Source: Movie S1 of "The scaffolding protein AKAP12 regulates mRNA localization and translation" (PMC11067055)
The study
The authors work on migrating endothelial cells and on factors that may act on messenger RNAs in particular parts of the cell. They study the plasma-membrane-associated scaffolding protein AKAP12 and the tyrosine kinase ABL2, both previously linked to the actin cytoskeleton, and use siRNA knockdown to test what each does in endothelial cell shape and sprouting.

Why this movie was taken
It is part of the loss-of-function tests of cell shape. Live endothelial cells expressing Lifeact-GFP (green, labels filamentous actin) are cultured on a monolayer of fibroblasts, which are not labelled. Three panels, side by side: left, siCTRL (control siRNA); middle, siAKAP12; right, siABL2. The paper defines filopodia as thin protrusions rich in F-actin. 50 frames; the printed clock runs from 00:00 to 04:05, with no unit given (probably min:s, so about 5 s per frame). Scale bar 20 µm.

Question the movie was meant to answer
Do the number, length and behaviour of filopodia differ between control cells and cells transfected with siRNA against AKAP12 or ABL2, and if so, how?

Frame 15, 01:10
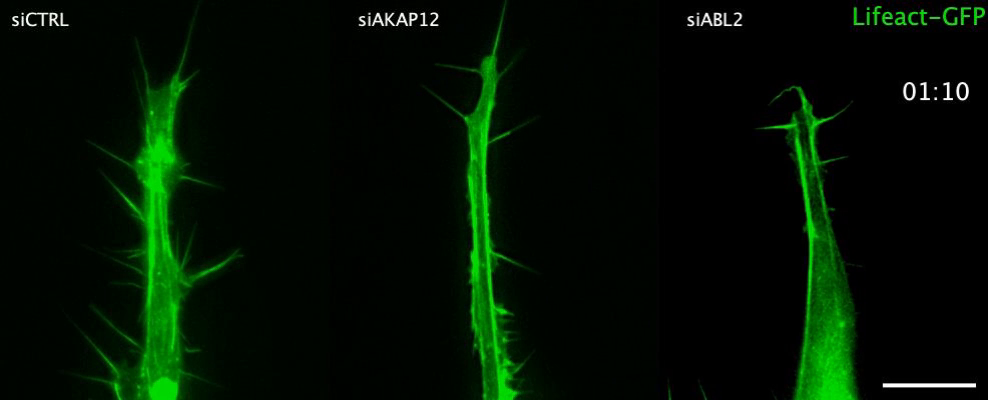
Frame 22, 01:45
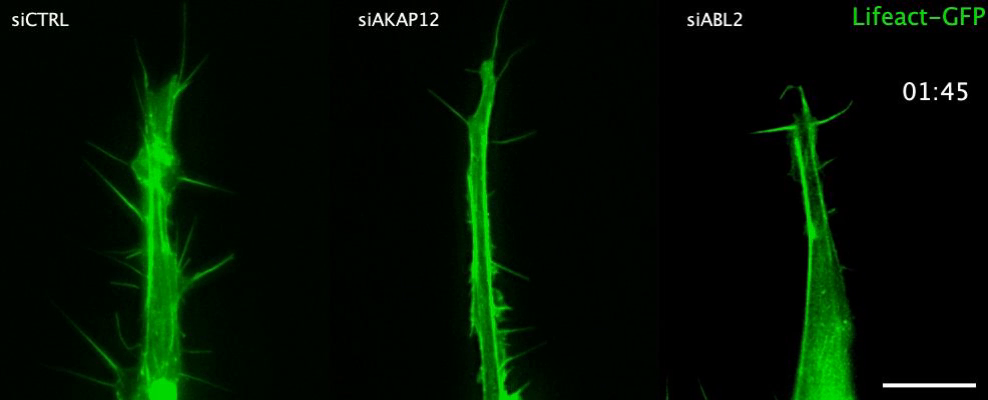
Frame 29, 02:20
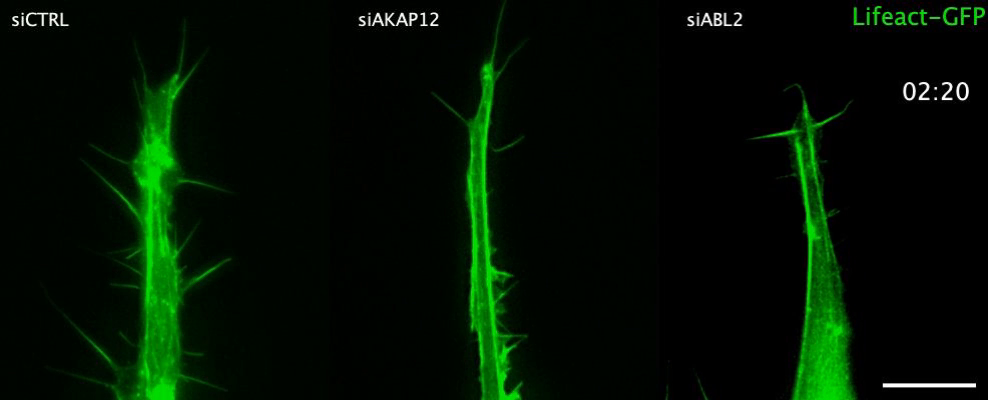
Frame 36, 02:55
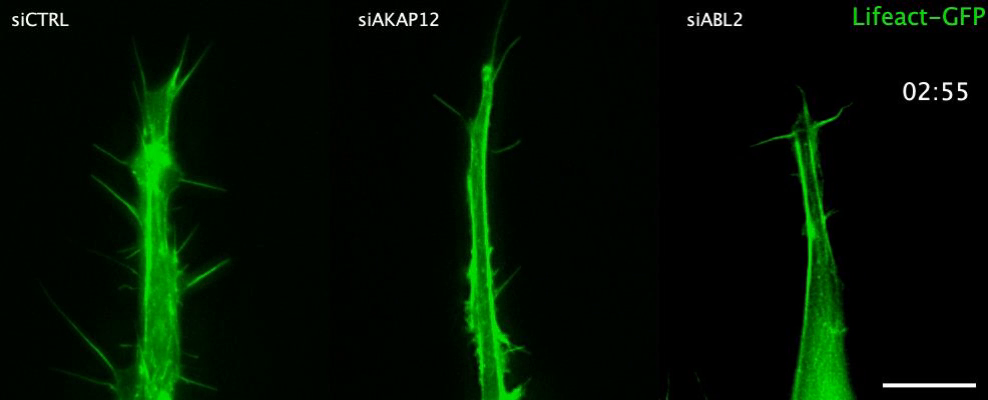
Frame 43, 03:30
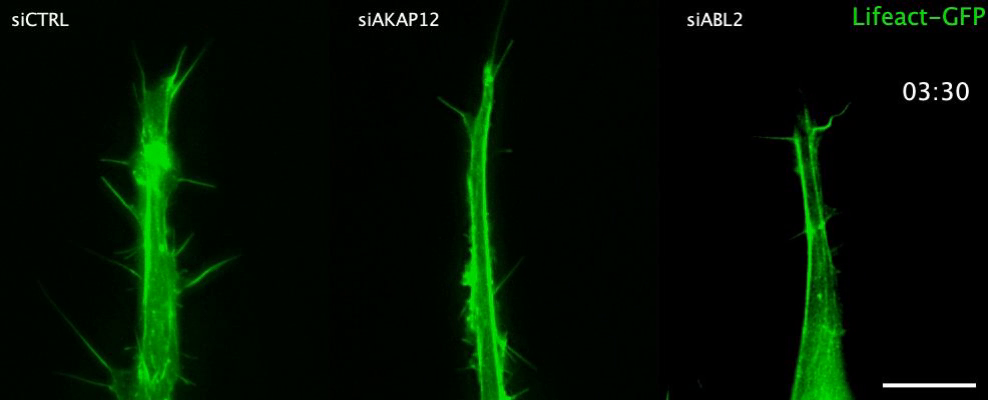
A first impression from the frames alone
Filopodia in one cell are lost in two ways: straight shortening, or folding into a J or V and then collapsing. Seen: one rear filopodium goes from nearly straight to wavy, then J-shaped, then V-shaped, and becomes a stub by about frame 27-29. A second, left of the swelling, swings rearward, kinks into a V at frame 48 and is a short bright rod by frame 50. Over the same minutes a left-flank filopodium shortens by several micrometres while staying straight with a fixed direction. The siABL2 hook (frames 1-36) also folds before it is lost, so folding is not specific to a knockdown. Known: actin shafts in other cells can twist, buckle and coil while being pulled inward. Inference: an end held by matrix or a fibroblast may set the mode. A held end would favour straight retraction under tension or compression buckling, and a released end would favour twisting and coiling. Fold frequency would then be a measurable property that filopodial counts miss.

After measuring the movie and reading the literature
Endothelial filopodia can kink while they shrink
In one short movie of live blood-vessel cells, some of the thin actin-filled feelers bend sharply while shrinking and others shrink straight, but the same feeler can do both, so the bend may be a phase of shrinking rather than a separate way of being lost.

Filopodia probe the surroundings of a sprouting endothelial cell and are then withdrawn. The first reader saw two ways of withdrawal in one control cell: straight shortening, and folding into a J or V. What cannot be tested comes first: no adhesion is labelled, the fibroblasts are invisible, imaging was a single movie with no z-stack stated, and there is one cell per condition.

The shapes are real. The rear filopodium is straight at frames 9-14, S-shaped at 16-18, J-shaped at 20-22 and a V at 23, where its path is 1.42 times its end-to-end distance. The filopodium beside the swelling swings rearward, is a V at frame 48, then a short bright rod. Of six shortening filopodia that I followed in the control cell, two folded strongly, one bent mildly and three stayed nearly straight. Frames are not repeated or saturated, drift is slow and sharpness steady.

Two separate ways are not established. All four strongly bent shafts, two control and one in each knockdown panel, had been nearly straight; three were already shortening then. Three of the four reopened at least partly, and the siABL2 one was not lost. In the rear filopodium the distal arm kept its length at frames 19-23 while the proximal arm fell from 4.7 to 2.6 µm, as if the shaft were drawn in past a hinge. That is inference from one shaft.

Some measurements favour two modes. All three bent shafts tested shortened faster once bending, clearly in the two control ones (5.4 to 7.3 and 2.9 to 5.4 µm/min) and slightly in the siAKAP12 one. The folding control tips jump up to 1.55 and 1.98 µm per frame, against at most 0.78 in the straight shaft, which could mean release from a hold. But the straight shaft's tip also moves in, so a hold is not shown. I put phases of one process at about 60% and two modes at 22%; so few shafts cannot settle it.

The source paper's two figures and supplement report filopodial number and maximum length only. The phenomenon is known elsewhere: in NG108-15 growth cones filopodia kink locally with straight remaining segments, and attachment is already proposed to keep them straight. Twisting shafts coil in several cell lines, and growth-cone bundles kink near a cofilin-rich base. The authors' own program can measure straightness. What is left is an endothelial example with partial reopening: a new case of a known kind, of low interest. Fast 3D imaging with a tip-adhesion marker would decide the role of attachment.

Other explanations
1. Two discrete loss modes set by whether the tip is held: about 22%. For: both folding control shafts speed up; their tips jump up to 1.55 (F1) and 1.98 (F2) µm per frame, against at most 0.78 in straight S, as a release could give; 3 of 6 control shafts stay straight. Against: straight and folded phases in the same shaft (4 of 4), mild and intermediate bends (1.03, 1.17, 1.22), and S's tip also moves in (about 5 µm), so its straightness is not shown to need a hold. S does pause almost still at frames 45-48 (0-0.22 µm per frame), which a hold could explain. No adhesion label.
2. Tilt through focus as the whole cause: about 8%; probably contributes to lengths. Widefield, no z-stack stated. Against: V with both arms and apex visible, shaft continuous at 15-29, steady sharpness. For: F1 dims (60 to 44 grey levels), F2 brightens (46 to 75), and its steps at 46-48 are too large to follow at 5 s.
3. Pushing by the veil seen beside F1 at 9-15, or by an unlabelled fibroblast: about 8% as the separate cause; cannot be excluded.
4. Drift, compression, splicing or scaling: about 2%; neighbours stay straight in the same frames.
Twist, compression or cofilin softening are mechanisms within the explanation, untested.

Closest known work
Nearest: PMC3705140 (opened), NG108-15 neuronal growth cones with Lifeact. Separates fold collapse from pull retraction; filopodia kink locally with straight remaining segments, one folds up 180°, one bends into z; already ties straight fibres to attachment and collapse into themselves to detachment. Left as new here: single filopodia of endothelial cells on fibroblasts, and partial reopening within one shaft.
PMC8960877 (opened): bending, buckling and coiling with shortening in several cell lines in 3D, explained by shaft twist; knockdown of myosin Va, Vb or X slows tip rotation. No endothelial cells found by keyword; no sorting of loss modes in the parts read.
PMC9068697 (opened): growth-cone filopodia kink and collapse near a cofilin-rich base, bending at the cofilin/fascin transition.
PMC5626553 (opened): Filopodyan measures straightness and waviness, notes buckling and looping as a tracking problem, and its examples filter above mean waviness 0.35-0.38. So shape is already measurable.
PMC8910162 (opened at keywords): HUVEC Lifeact filopodia, retraction 42-49 nm/s (2.5-2.9 µm/min), no folding in the passages found. S and siAKAP12 fit; F1 is about twice as fast or more.

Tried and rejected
Artefact checks found nothing that mimics folding. Positive control for the bend measure: 112-134° in folds visible by eye against 17-48° in straight S; tortuosity is insensitive in short shafts, as the mild left kink shows (1.03). A check extra census: R2 traces overshot the tip and are discarded. F2 rod at 49-50 not traced (merges with body). Boxed intensity for F1 contaminated by neighbours, not used. My first reading, that shortening rate is unchanged by the fold, is withdrawn after a check. Fold frequency by condition not computed: one cell each. Ten searches returned no endothelial report of filopodial folding among titles and openings; open-access index only; Leijnse 2015 (PNAS), cited in a check, was not found or read.

